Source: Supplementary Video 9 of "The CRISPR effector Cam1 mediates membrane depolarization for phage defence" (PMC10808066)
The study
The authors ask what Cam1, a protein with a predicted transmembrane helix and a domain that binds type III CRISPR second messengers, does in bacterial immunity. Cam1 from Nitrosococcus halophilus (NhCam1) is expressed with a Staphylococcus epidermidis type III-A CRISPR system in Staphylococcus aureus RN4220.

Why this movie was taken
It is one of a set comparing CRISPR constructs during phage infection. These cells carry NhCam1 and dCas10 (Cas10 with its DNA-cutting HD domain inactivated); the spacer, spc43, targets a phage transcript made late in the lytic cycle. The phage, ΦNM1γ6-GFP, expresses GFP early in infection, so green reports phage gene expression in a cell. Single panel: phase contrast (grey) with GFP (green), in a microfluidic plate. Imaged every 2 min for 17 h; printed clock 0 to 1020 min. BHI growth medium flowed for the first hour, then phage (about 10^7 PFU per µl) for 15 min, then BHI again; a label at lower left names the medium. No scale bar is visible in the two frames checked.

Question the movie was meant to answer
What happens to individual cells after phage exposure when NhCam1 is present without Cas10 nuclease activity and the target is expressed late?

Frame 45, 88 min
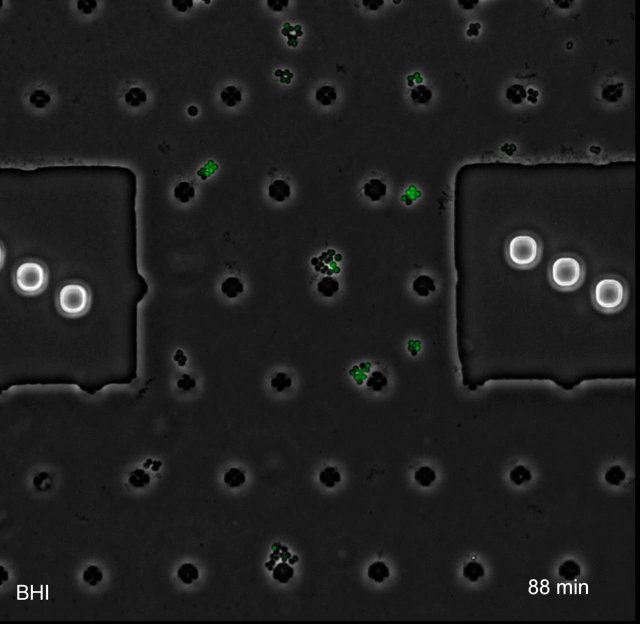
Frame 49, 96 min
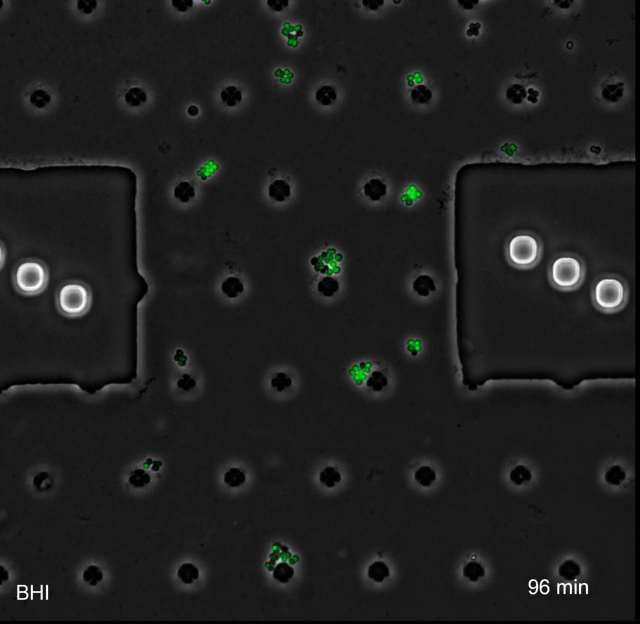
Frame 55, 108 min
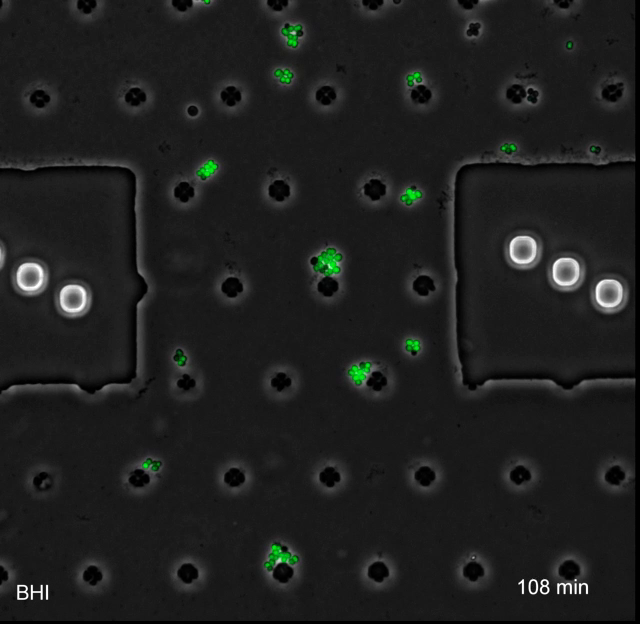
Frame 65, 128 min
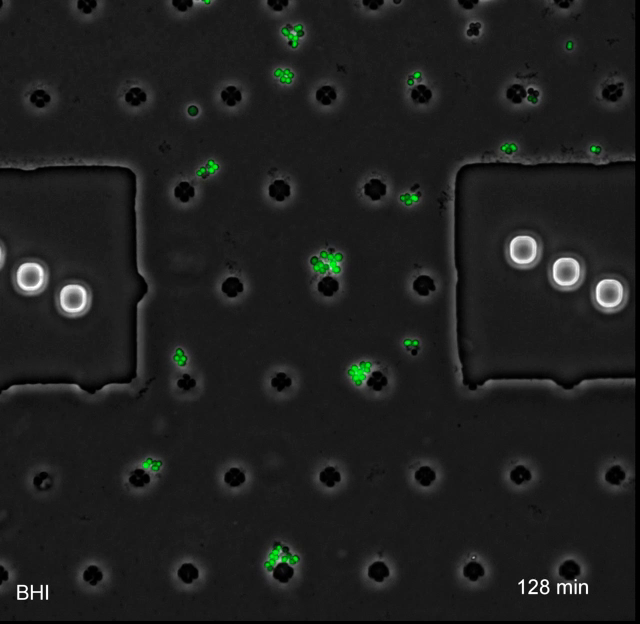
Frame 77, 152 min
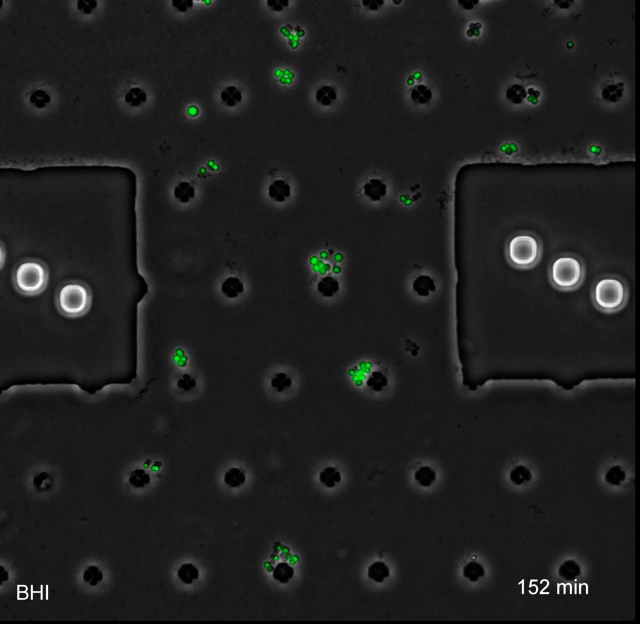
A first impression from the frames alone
The last coccus in its cluster to express phage GFP becomes its brightest and longest-lasting survivor. Frames: at 88, 96, 108 and 116 min this coccus stays dark while its siblings light up. It is faintly GFP-positive at 128 min and bright by 152 min. By 174 min most siblings have lysed, and a coccus in the same place is the brightest cell of the cluster; it still holds GFP at 1020 min. The notes describe a late dark coccus and a brightest survivor but do not link them; position indicates they are the same cell. Established: GFP is an early phage product and spc43 targets a late transcript. Inference: late onset with high GFP suggests an infection held in its early phase, perhaps by low phage dose, a slow host or superinfection by phage from lysed siblings. If it never reached late transcription, it may have survived without triggering Cam1. The alternative is that it did reach late transcription and Cam1 stopped it before lysis. These predict opposite Cam1 states in the most conspicuous survivor.

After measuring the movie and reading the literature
The last cell to light up never divided
The bacterium that switched on the virus's green reporter last in its cluster had not divided before the virus arrived; in this strain and others, cells or clusters that were barely growing lit up late, but only some of them outlasted their neighbours.

What is not tested comes first. No lineage-based count of divided and undivided cells against fate was made, and these movies carry no late-gene, voltage or viability signal. One test came out against a strong claim: growth before infection did not significantly predict GFP retention in any of four movies.

The observation itself holds. The outer-left coccus of the central cluster keeps its place throughout, with about a pixel of stage drift. Its GFP appears at 104-112 min, stays near plateau to about 490 min and is detectable at 1020 min. It is the last of 14 seeded positions to light and holds half its peak to 902 min, against at most 372 for siblings. It is brightest only narrowly at peak, near the display ceiling.

The reader missed that this cell never divided, while its neighbours multiplied before phage arrived. Among eight undivided cells that I inspected in this movie and Video 10, seven turned green, all later than their movie's median; three of those seven were still green at 720 min, four were not, and one cell never turned green. These were picked after seeing the data. As a less selective check, eight of eight clusters that barely grew lit later than the median, and five of eight kept GFP past 250 min. Growth predicts onset here (rho -0.88, 18 clusters) and in Videos 5 and 10, but not significantly in Video 6. Late cells keep GFP longer within clusters in four of five movies; Video 8 is reversed. Even here the relation is not smooth, and late cells are not generally brighter.

The reader asked whether Cam1 was on or off in this cell. The movie cannot say. The movie captioned as the non-targeting control contains one look-alike, last to light and green to 720 min, so Cam1 is probably not required for the pattern, though its division history is unresolved and the text and captions disagree on video numbers. Phage from lysed siblings did not start the target's infection: its GFP precedes the first sibling losses at about 118-124 min.

Best reading: slow host growth delayed phage expression (likely, by inference); why this cell then persisted is open, with a stalled cycle or Cam1 arrest both possible. Slow hosts delaying or escaping lysis are known in E. coli. Fig. 5e shows this exact cell without comment. It is an ordinary but real case, and a caution that an unlysed green cell need not report immunity.

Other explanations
1) Cam1 stopped this cell after late transcription began: ~25% for its retention, ~5% for its late onset. FOR: spc43 and NhCam1 are present; the paper reports arrest without lysis. AGAINST being required: one look-alike and the onset-retention link in the movie captioned delta-spc. It cannot be excluded in the target itself.
2) Superinfection from lysed siblings: ~5% for the target. Its GFP is measurable at 104-108 min; the first siblings in its cluster are lost at ~118-124 min and the first losses anywhere are at ~104-110 min. Still possible for the Video 10 cells lighting at 190-234 min.
3) Low dose or late adsorption by chance: ~15% for onset. FOR: median onset is later at low dose (99 against 92 min). It does not predict the growth link, but may combine with it.
4) Artefact: ~2%. No cell swap, no duplicate frames (smallest difference 0.49). Saturation affects only the brightness claim; bleaching would shorten retention.

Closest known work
PMC10491631 (opened), nearest: single E. coli with T4 in microfluidics; lysis is slower in lag and stationary phase and slow-growing cells survive in isolation. Same: a slow cell outlasts faster kin without a stated genetic change. Left as new: S. aureus, an early-gene reporter giving onset time per cell, and its link to growth before phage.
PMC10761892 (opened in passages): phages 'hibernate' in deep-dormant hosts; productivity follows host growth. Differs: starved bulk cultures, no onset timing.
PMC13483400 (abstract only): model of prolonged latent period in starved hosts.
PMC10808066 (source, opened): shows the cell, no comment.
None of the search results reported phage reporter onset against prior division in S. aureus; only titles and openings were seen for most.

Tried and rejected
First crops missed the cluster. A darkness tracker slid onto a neighbour. A first population run starting at 92 min floored onset times and was redone from 70 min. Rejected: 'late cells become brightest' as a rule (within clusters onset against peak -0.02 main, -0.21 Video 10, -0.43 Video 5, -0.76 Video 6, -0.39 Video 8). Rejected: 'undivided cells outlast the rest' as a rule (3 of 7; growth-retention not significant in 4 of 4 movies). Rejected for the target by timing: superinfection. Not shown: that Video 5's look-alike was undivided. Caveats: retention mixes lysis, bleaching and cell movement; glare biases onset in packed clusters; seed detection missed cells; clusters are small and not fully independent; many tests without correction.

